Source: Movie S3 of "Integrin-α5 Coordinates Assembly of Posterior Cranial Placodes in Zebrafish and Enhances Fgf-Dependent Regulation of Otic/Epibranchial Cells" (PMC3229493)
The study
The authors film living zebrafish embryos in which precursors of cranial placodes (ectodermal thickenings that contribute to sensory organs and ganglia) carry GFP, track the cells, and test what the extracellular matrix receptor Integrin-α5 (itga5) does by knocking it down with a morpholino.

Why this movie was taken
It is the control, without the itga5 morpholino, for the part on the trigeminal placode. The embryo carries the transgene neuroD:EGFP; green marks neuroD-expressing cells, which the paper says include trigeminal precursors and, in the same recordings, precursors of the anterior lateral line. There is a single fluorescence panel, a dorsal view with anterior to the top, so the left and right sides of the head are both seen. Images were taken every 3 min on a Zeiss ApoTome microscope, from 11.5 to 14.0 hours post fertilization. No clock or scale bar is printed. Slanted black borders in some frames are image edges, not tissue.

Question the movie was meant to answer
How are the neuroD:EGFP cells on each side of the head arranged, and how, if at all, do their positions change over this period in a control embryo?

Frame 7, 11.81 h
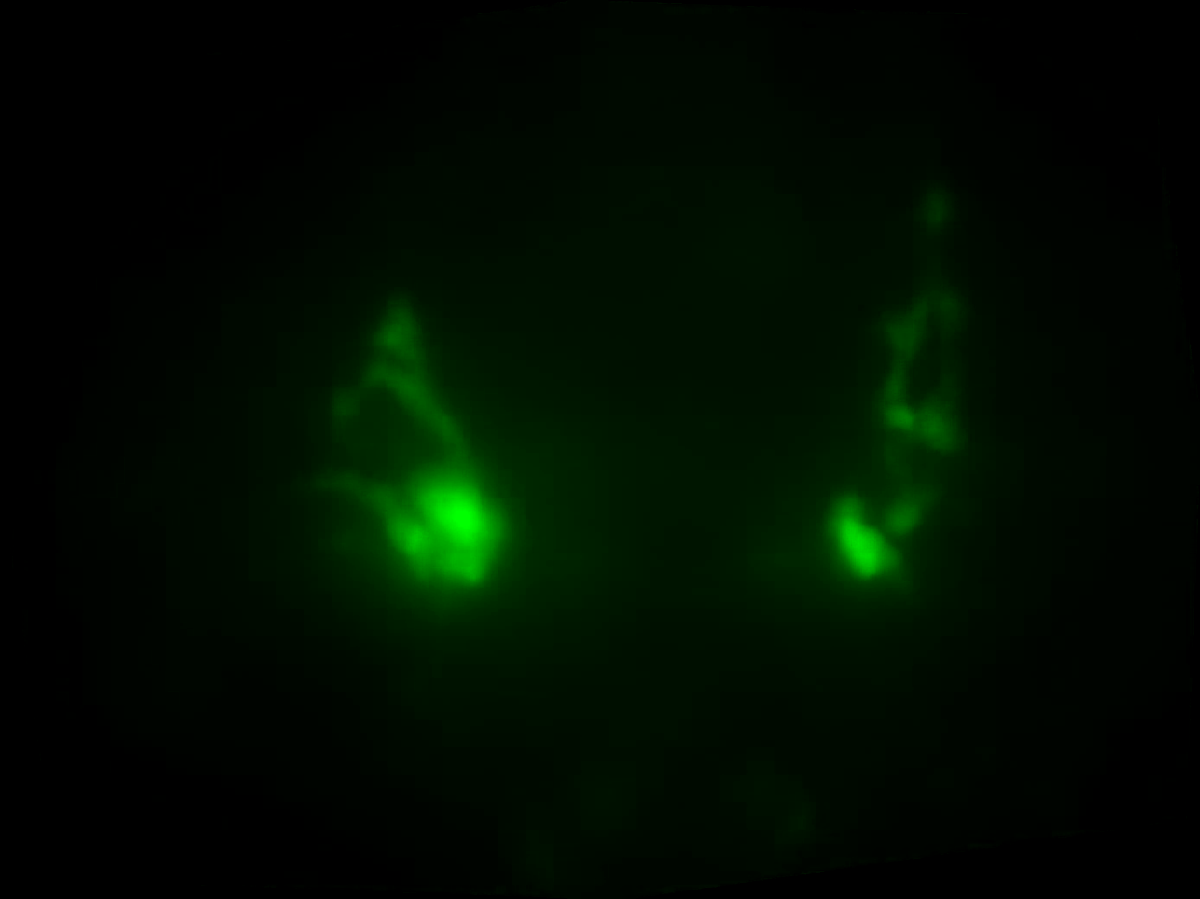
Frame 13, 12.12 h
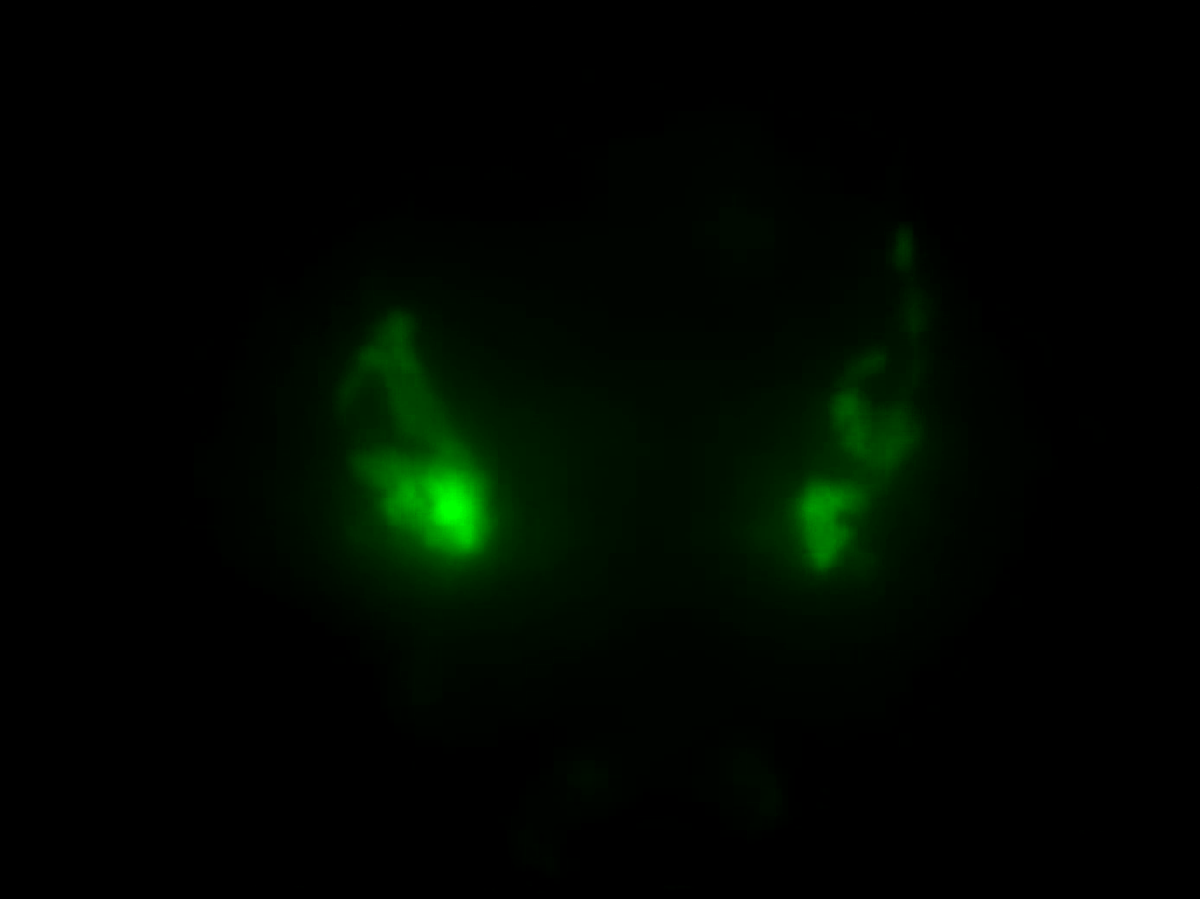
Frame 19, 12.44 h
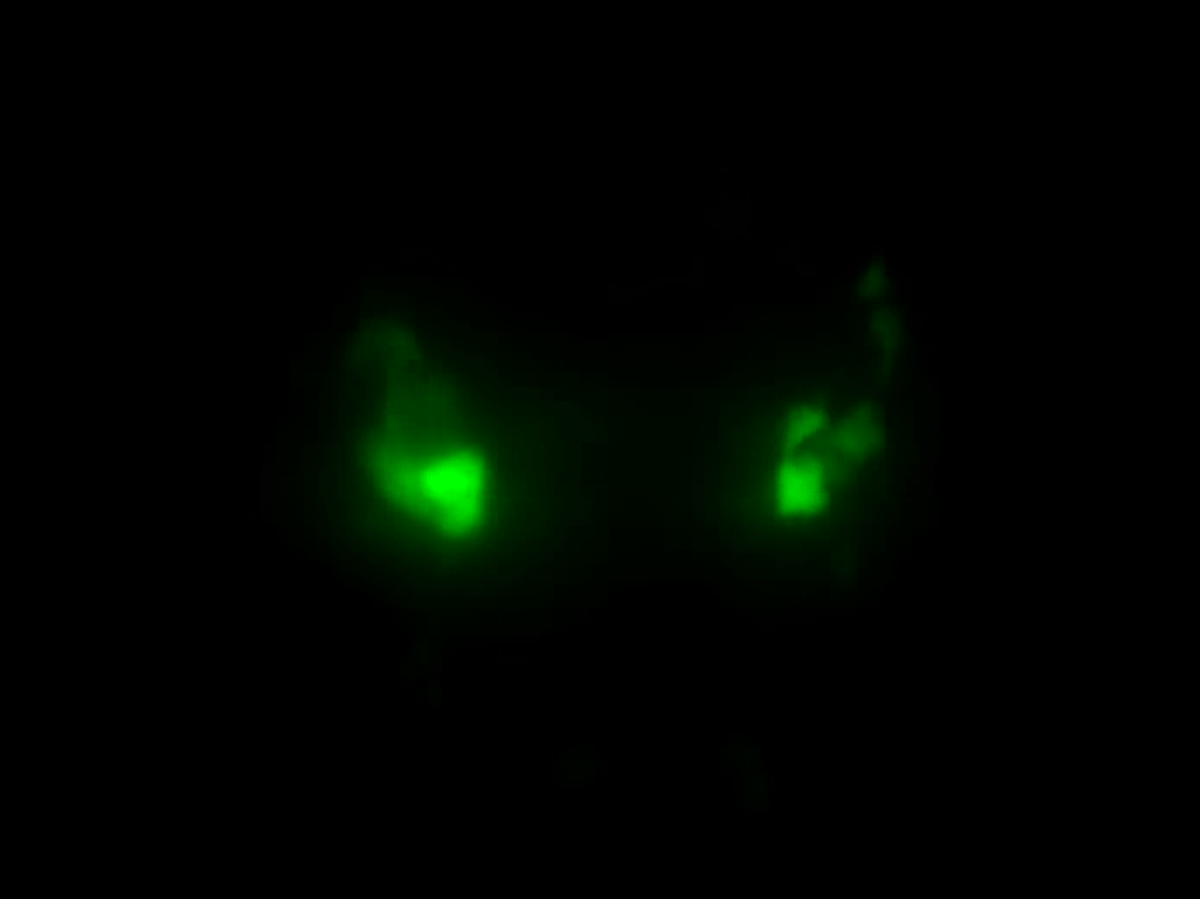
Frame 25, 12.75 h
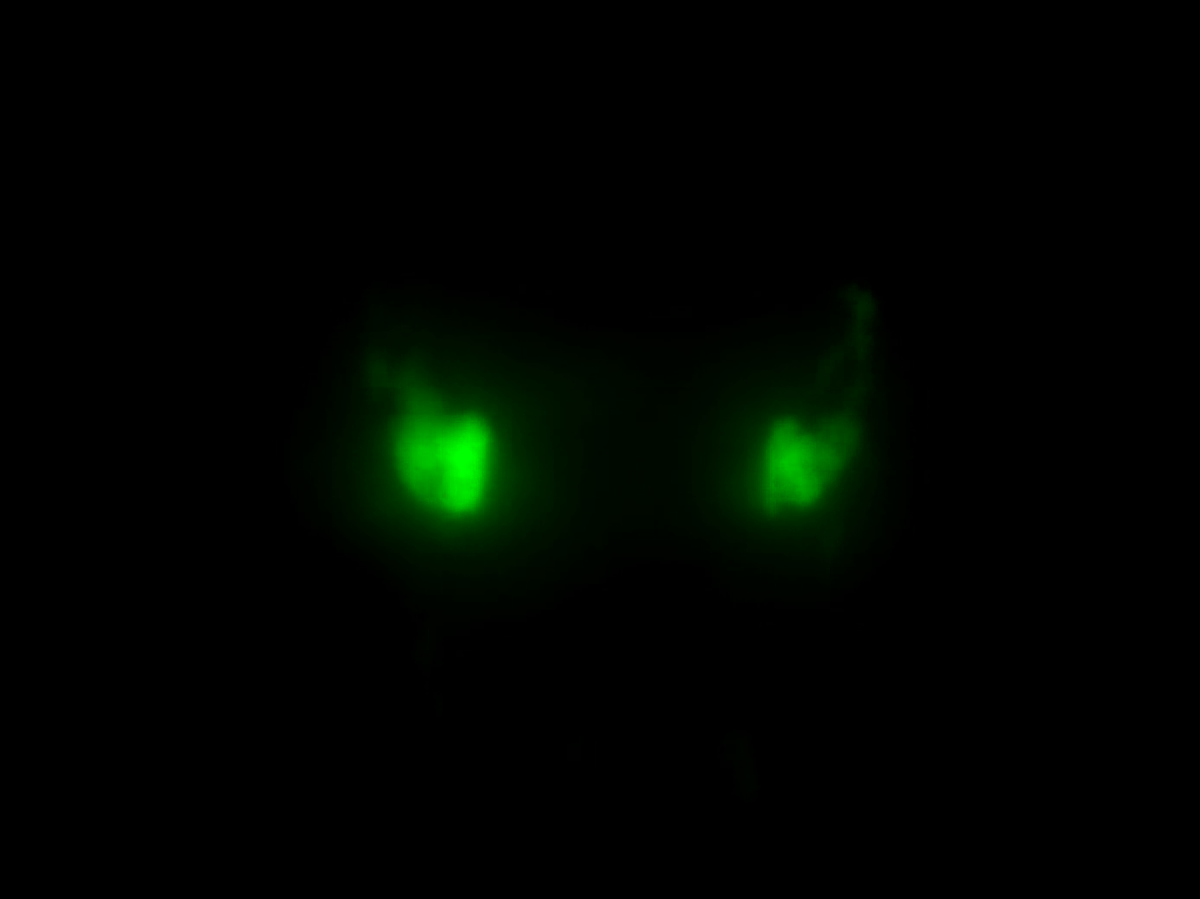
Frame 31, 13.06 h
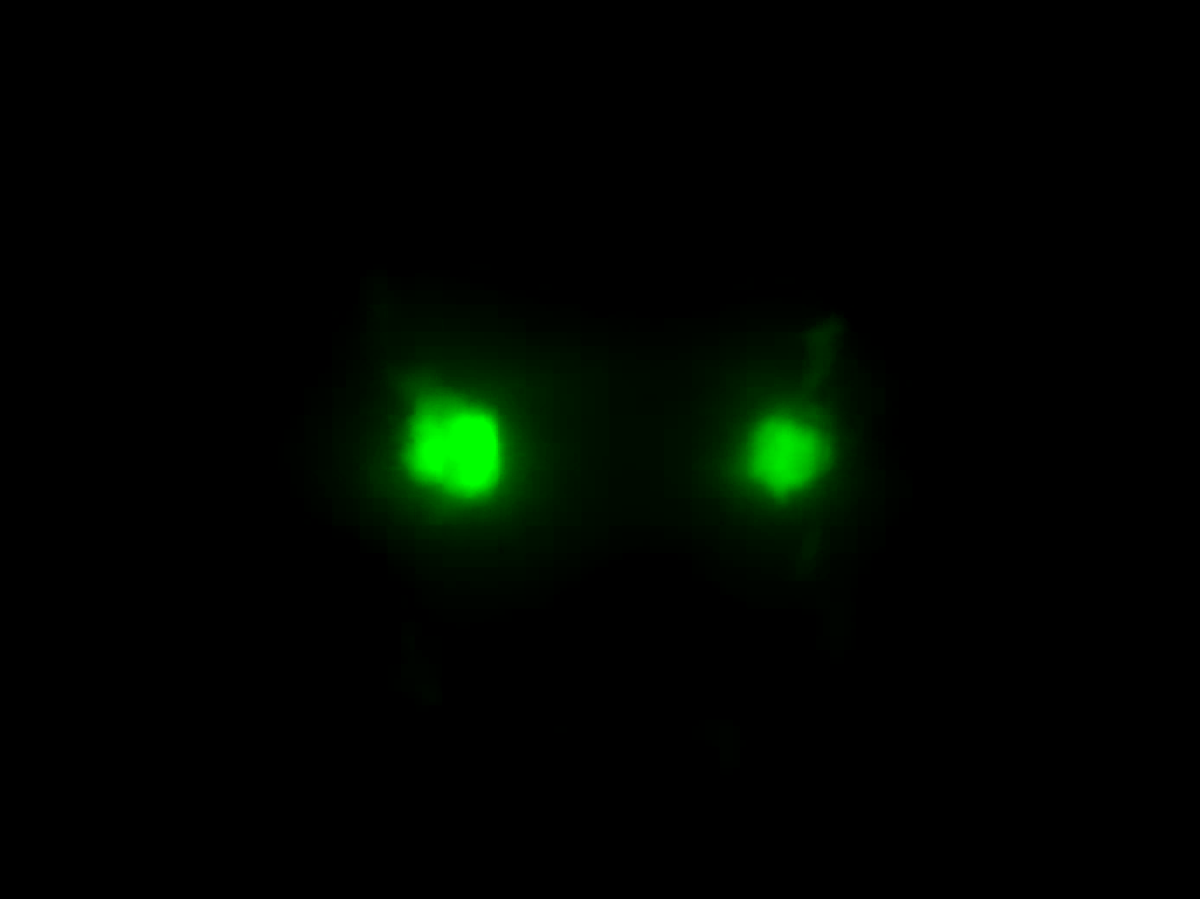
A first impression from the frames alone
Anterior precursors travel backward onto cores that ride the forward drift of the head. The frames show the most anterior cells on both sides moving posteriorly and inward, while the cores and hindbrain patches shift slightly forward. The fields therefore shorten mainly from the front. Convergence purely toward the midline does not explain this. Inference: the posterior core acts as an adhesive or attractive anchor, and anterior cells crawl to it. Axial compression of the surrounding ectoderm remains possible.

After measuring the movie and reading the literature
Front trigeminal cells move back into the cluster
In one normal zebrafish embryo the front-most future trigeminal nerve cells on the right clearly move backward and inward onto a dense cluster that shifts forward about as much as the hindbrain, a convergence the source paper already plots and attributes to directed migration.

What could not be tested comes first: the embryo's core was not ablated, unlabelled ectoderm is invisible, and there is no second control movie of this placode. Why the cells move therefore stays open; what follows concerns one embryo.

Trigeminal precursors start as a scattered strip on each side of the head and gather into a compact ganglion. The first reader saw front cells travelling back while the dense rear cores and hindbrain slip forward. On the right this is clear. The front-most cell, the only one followed through every frame, moves 126 px backward and 106 px inward between frames 7 and 31, and two partial right-side traces agree in direction. Both cores move forward, 78 and 90 px, as do both hindbrain patches, 67 and 74 px. Measured from the hindbrain, the cores hardly move along the axis, and the tip moves about 196 px back. Front edges retreat on both sides at low thresholds, while rear edges advance only about 10 px relative to the hindbrain.

Several measurements limit this. No left front cell could be followed; the one lasting left trace went forward, and a faint streak in front drifts forward. The edge result weakens at high thresholds. In frames 1 to 7 the left field shortened from the rear, so front-led shortening holds only for the chosen window. Both hindbrain patches slide to image left, so roll or drift alters the exact directions.

The itga5 morphant is a softer contrast than I first wrote. Its front edges do not retreat over the same frames at low threshold, but retreat slightly at the highest threshold and clearly after frame 37. That fits delayed convergence, which the paper reports.

The biology is already in the paper. Fig. 5C draws this embryo's tracks converging from front and rear, Fig. 10A makes it a model, and Figs 1 and S1 show the fixed-embryo endpoints. The text attributes it to directed, Integrin-a5-dependent migration resembling the Sdf1/Cxcr4 phenotype. The same kind of movement against a forward-moving brain, with neighbours tracked, is published for the zebrafish olfactory placode.

What is left is a small descriptive refinement: in one time window, the core keeps pace with the hindbrain and most shortening comes from the front. The anchor idea is untested, since a chemokine or matrix cue would give the same tracks. I put guided convergence plus head drift at about 75%, and the anchor as main cause at about 12%.

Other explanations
1. Core is an adhesive or attractive anchor (first reader). Needed test: core ablation; cannot be run. For: cells end on the core, the densest part. Against: a core is also simply where convergence ends; a diffuse chemokine or matrix cue predicts identical tracks. Untested; about 12% as main cause.
2. Passive compression of the ectoderm, or a push from underlying neural crest. Needed test: speed of unlabelled neighbours; not visible here. For: untested. Against, weakly: hindbrain and one faint anterior patch (y 284 to 219, frames 1-17) go forward, but these are neural or deep tissue, not adjacent ectoderm; front retreat is reduced or delayed in 1 morphant embryo; scattered morphant cells wander (Fig. 5F). About 10%.
3. Head pitch or roll, plus fading of dim front cells by display scaling. For: leftward shift of both hindbrain patches, unequal inward core shifts relative to them (right about 20, left about 60 px), and threshold dependence. Against: the right tip is a continuous spot, and tip-to-core axial distance falls from 343 to 127 px, more than plausible tilt (inference). About 3% as main cause; probably distorts the exact vectors, and part of the left edge.

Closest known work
Nearest: PMC3229493 (source, opened): same embryo, same convergence. Left over: expressing the motion relative to the hindbrain, with most shortening from the front in one time window.
PMC5561127 (opened passages): zebrafish olfactory placode; front and rear cells actively converge along the axis while brain cells move forward and skin does not follow. Same pattern, different placode, with the neighbour tracking that is missing here.
PMC5155537 (opened passages): Xenopus lens and otic placode cells move at neighbours' speed but more persistently; says active versus passive remained undetermined for observed placode movements including Bhat and Riley's.
Reference 14 of the source (Sdf1/Cxcr4 in trigeminal convergence): known only through the source's citation; not opened.
PMC7012813 (not opened; abstract): neural crest-placode chase-and-run model; a mechanism rival only.

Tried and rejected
Automatic tracks of the right mid-anterior cell and left apex were lost (frames 14 and 7). Top edges thresholded on core brightness jump (right 274, 331, 301) and were replaced by background-subtracted edges, themselves threshold-dependent. Frame-43 and frame-49 rear edges can include the anterior lateral line and are ignored. Anterior-patch readings after frame 17 jump to another structure. Local-contrast montages did not make left cells followable one by one. No repeated frames: smallest maximum frame-to-frame difference 42 grey levels. Earlier claim that front retreat is "absent" in the morphant withdrawn: it is reduced or delayed. Movies S1 and S2 not opened: different placode and marker.

